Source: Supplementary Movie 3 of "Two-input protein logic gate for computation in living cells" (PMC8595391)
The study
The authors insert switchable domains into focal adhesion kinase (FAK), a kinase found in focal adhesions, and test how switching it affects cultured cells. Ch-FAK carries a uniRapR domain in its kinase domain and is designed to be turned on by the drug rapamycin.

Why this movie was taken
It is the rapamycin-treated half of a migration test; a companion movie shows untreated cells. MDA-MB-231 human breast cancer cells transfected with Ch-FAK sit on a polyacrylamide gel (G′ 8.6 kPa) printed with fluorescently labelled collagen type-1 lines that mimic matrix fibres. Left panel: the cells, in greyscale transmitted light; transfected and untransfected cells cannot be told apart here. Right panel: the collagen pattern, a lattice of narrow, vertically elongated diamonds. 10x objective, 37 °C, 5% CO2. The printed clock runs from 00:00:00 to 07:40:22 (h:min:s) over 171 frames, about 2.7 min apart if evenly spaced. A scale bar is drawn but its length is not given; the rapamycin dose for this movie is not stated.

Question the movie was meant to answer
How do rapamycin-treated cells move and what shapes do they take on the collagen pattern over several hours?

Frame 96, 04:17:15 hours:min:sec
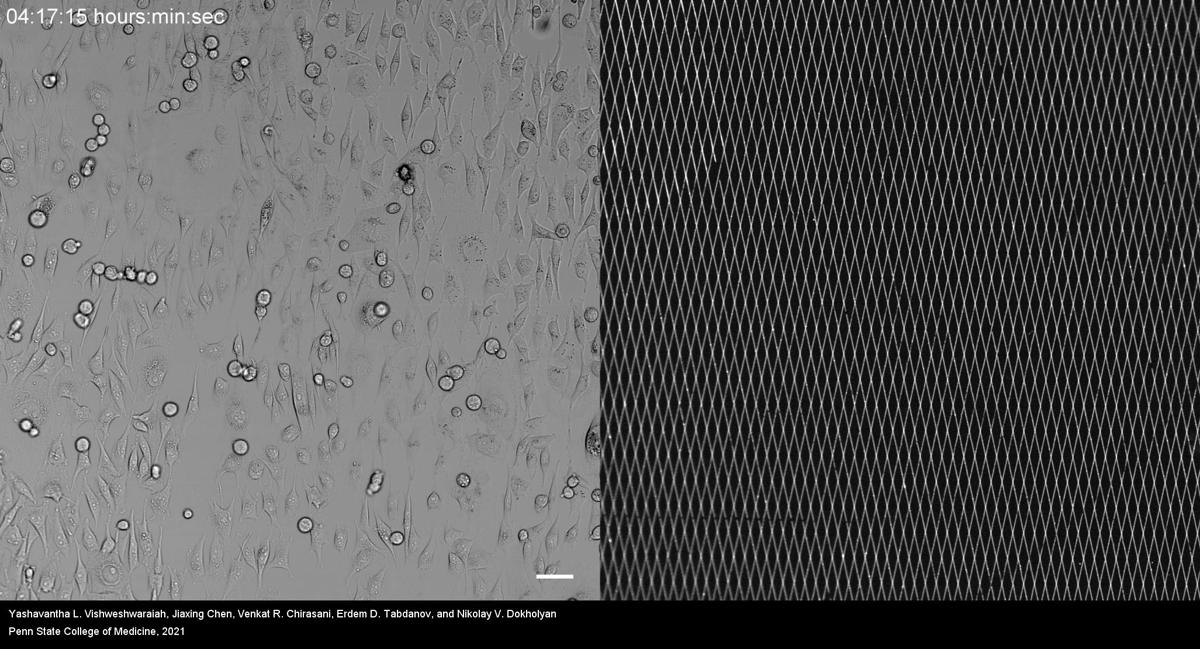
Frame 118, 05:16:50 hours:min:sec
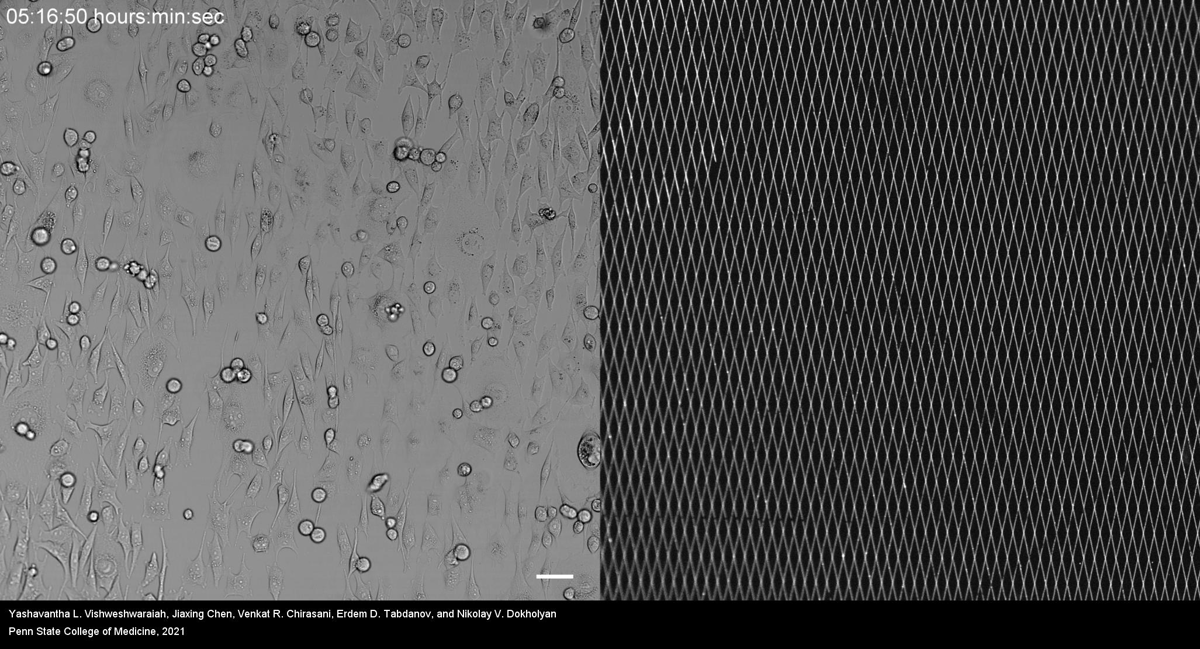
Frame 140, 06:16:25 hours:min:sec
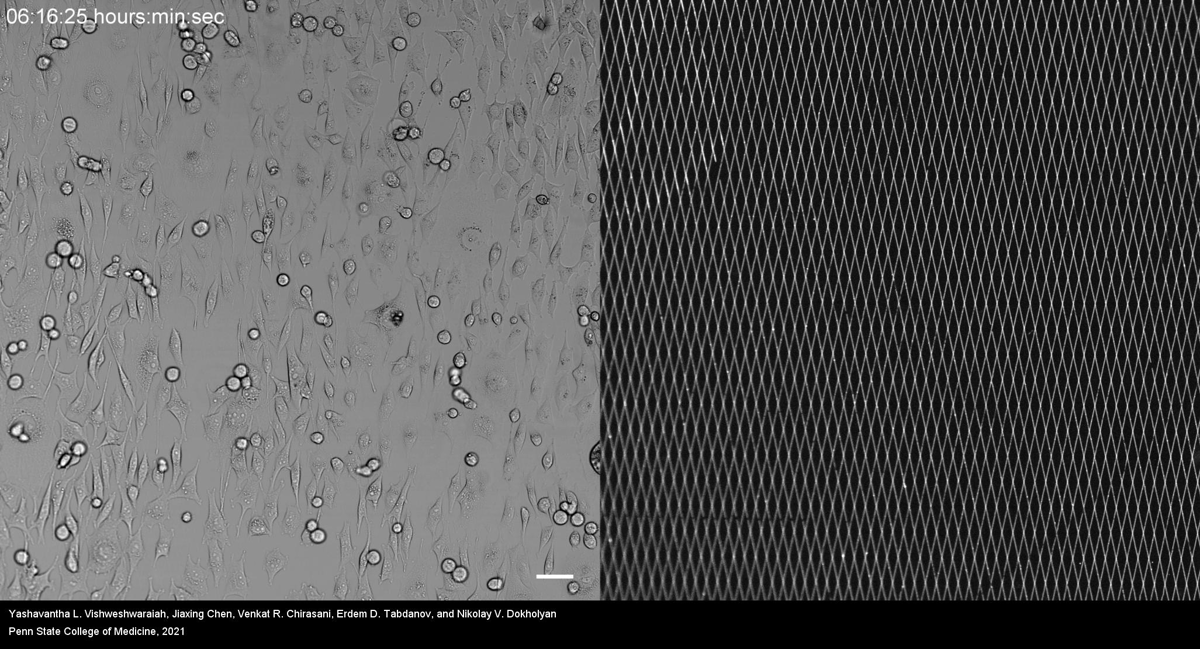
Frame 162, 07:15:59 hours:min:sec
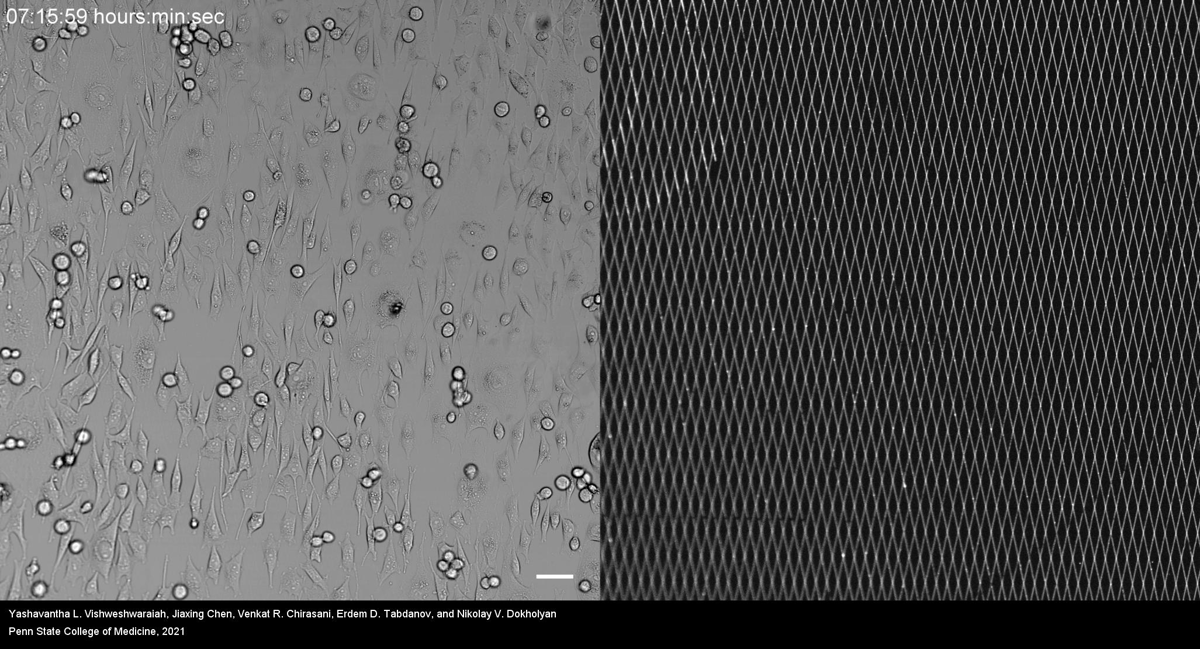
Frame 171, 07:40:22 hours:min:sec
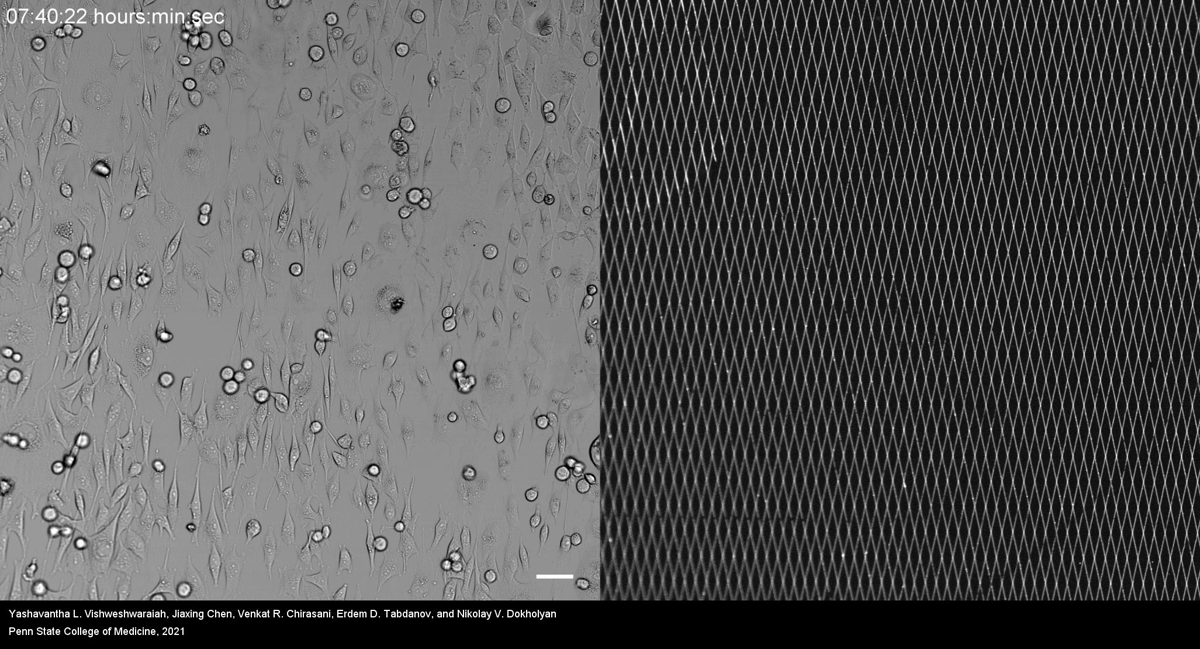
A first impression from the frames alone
A long-stationary round cell and a newly rounded neighbour converge along the collagen axis until they touch. Seen: the upper cell stays nearly in place from 0:00 to about 5:14, a small lens-shaped cell at first and round from about 2:00. After a second cell appears round below it, at about 5:14, their centres close from roughly 1.5 scale-bar lengths to contact by 7:40. The approach is fairly steady from about 5:55. Both cells move, the upper one down and the lower one up, and they also line up sideways. Neither visibly spreads. Inference: passive drift does not easily explain opposite motions. A faint process between them, a shared retraction fibre, traction felt through the lines or gel, or chance crawling on one line are all possible. Note 9 recorded only the final contact.

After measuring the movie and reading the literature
Two rounded cancer cells crawl into contact
Two rounded breast cancer cells really do come together along the collagen lines; one had just let go of the gel and then put out a thin leading process that reached the other only near the end, and no pull between them could be shown.

What could not be tested comes first: force between the cells, cause of the rounding, and any effect of rapamycin. This is one pair, picked because it met.

The convergence is real. An upper cell, round from about frame 42-48, stays almost still until about frame 118. A lower cell rounds up below it, and their centres close from 67 px at frame 117 to 12 px at 171, when they touch. From frame 132 each moves about 19 px towards the other. Identity swap and stage drift are excluded.

Closer viewing makes it more ordinary. Until about frame 112 the lower cell was an attached spindle with a long upward process. It let go, rounded at 114-118, hopped up, fell back 9 px, then regained pointed ends and crawled upwards. From about frame 143 it carried a thin process up the pattern. At first this pointed beside the upper cell; at about 153-159 it spanned the gap. When it disappeared the gap widened by 4 px before closing again. So the first reader's 'faint process' exists, late. It cannot explain the earlier, larger part of the approach, 50.5 to 26.7 px, during which no bridge was measurable, though a line thinner than the microscope resolves is possible.

Evidence for a mutual pull was not found. The cells' steps were not opposed (r about +0.2 to +0.4, within the null; simulated mirror-image motion gives -0.93). The lattice beside the pair moved at most 0.13 px over frames 132-171, within the scatter elsewhere.

Some numbers point the other way. Only 4 of 34 other round cells moved as far; contact from this starting geometry is expected in 0.7% of draws, or 0.13-0.18 events against 1 seen; and late windows show excess closing. Selection after the fact and repeated counting weaken these but do not remove them. The whole-movie test, without excess, does not include this pair.

At least 4 other round-cell meetings occur in this movie. The untreated movie has one, made by a round cell riding on a spread cell, so meetings need no rapamycin. A flat cell also lies in the gap here; its role is untested.

The paper does not describe the event in its text, Fig. 3, or Supplementary Figs 6 and 7. Meeting and sticking on lines, rear-release hops and rounding on detachment are known. I judge it an ordinary encounter of crawling cells, with a small chance that a late process helped.

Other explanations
1. A process from the lower cell grips the upper cell and draws them together (about 12%). For: a thin process is present from about frame 143 and spans the gap at about 153-159; when it is lost the gap widens by 4 px, 19 to 23. Against: most of the approach precedes bridging, the last closing (161-171) follows its loss, and steps are not opposed. At 143-151 it points beside the upper cell, up the pattern, as a leading process would.
2. Carriage or guidance by the flat cell (about 9%). For: it lies between the cells and the lower one moves up its edge; the control shows carriage on a spread cell. Against: no attachment visible at 10x; its own motion was not measured.
3. Pull through gel or lines (about 2%). Lattice displacement near the pair is at most 0.13 px over frames 132-171, inside the field p99 of 0.17; planted shifts of 0.3-1.5 px came back at about 0.6 of true size. Over frames 61-132 values reach 0.23 px with larger scatter. Smaller strain is not excluded.
4. Chemical attraction (about 2%): not testable here.
5. Stage drift or identity swap: excluded.

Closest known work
Nearest: PMC5161303 (opened, passages): cells on lines meet and may stick, reverse or walk past; same outcome, but spread polarised cells rather than rounded ones. PMC6414652 (opened, passages): rear-adhesion failure gives sudden translocation along aligned fibres, like the frame 114-126 hop, but with matrix recoil, not detected here. PMC10165398 (opened, passages): interphase cells losing adhesion round up and leave retraction fibres; enzyme-detached HeLa, no pair motion. PMC6478854 (opened, passages): contracting fibroblasts attract macrophages through fibrillar collagen; no such deformation detected here. PMC3773336 (search result only): collisions on micropatterned lines. Left as new: only the single instance, with both cells rounded.

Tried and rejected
Whole-panel registration of the cell channel was biased by moving cells, so drift came from the lattice; raw lattice shifts jumped by whole periods and were re-measured with a short search. My first reading that no thread ever spans the gap was wrong and is withdrawn. An averaged line test was inconclusive for frames 117-131 (contrast -5.9, off-axis range -6.3 to +3.3, the flat cell's edge) and showed no dark line for 132-150 (+0.7; a planted line of -4 gave -2.9); a faint bright line at about 145-149 may be the flat cell's edge. An earlier figure of 17% large movers included the pair itself; corrected to 4 of 34. One tracked contact (67,109) involves a dark, probably dying, mass and is not counted as a clear meeting. A metaphase-like bar in the upper cell at 141-149 was not followed by division.

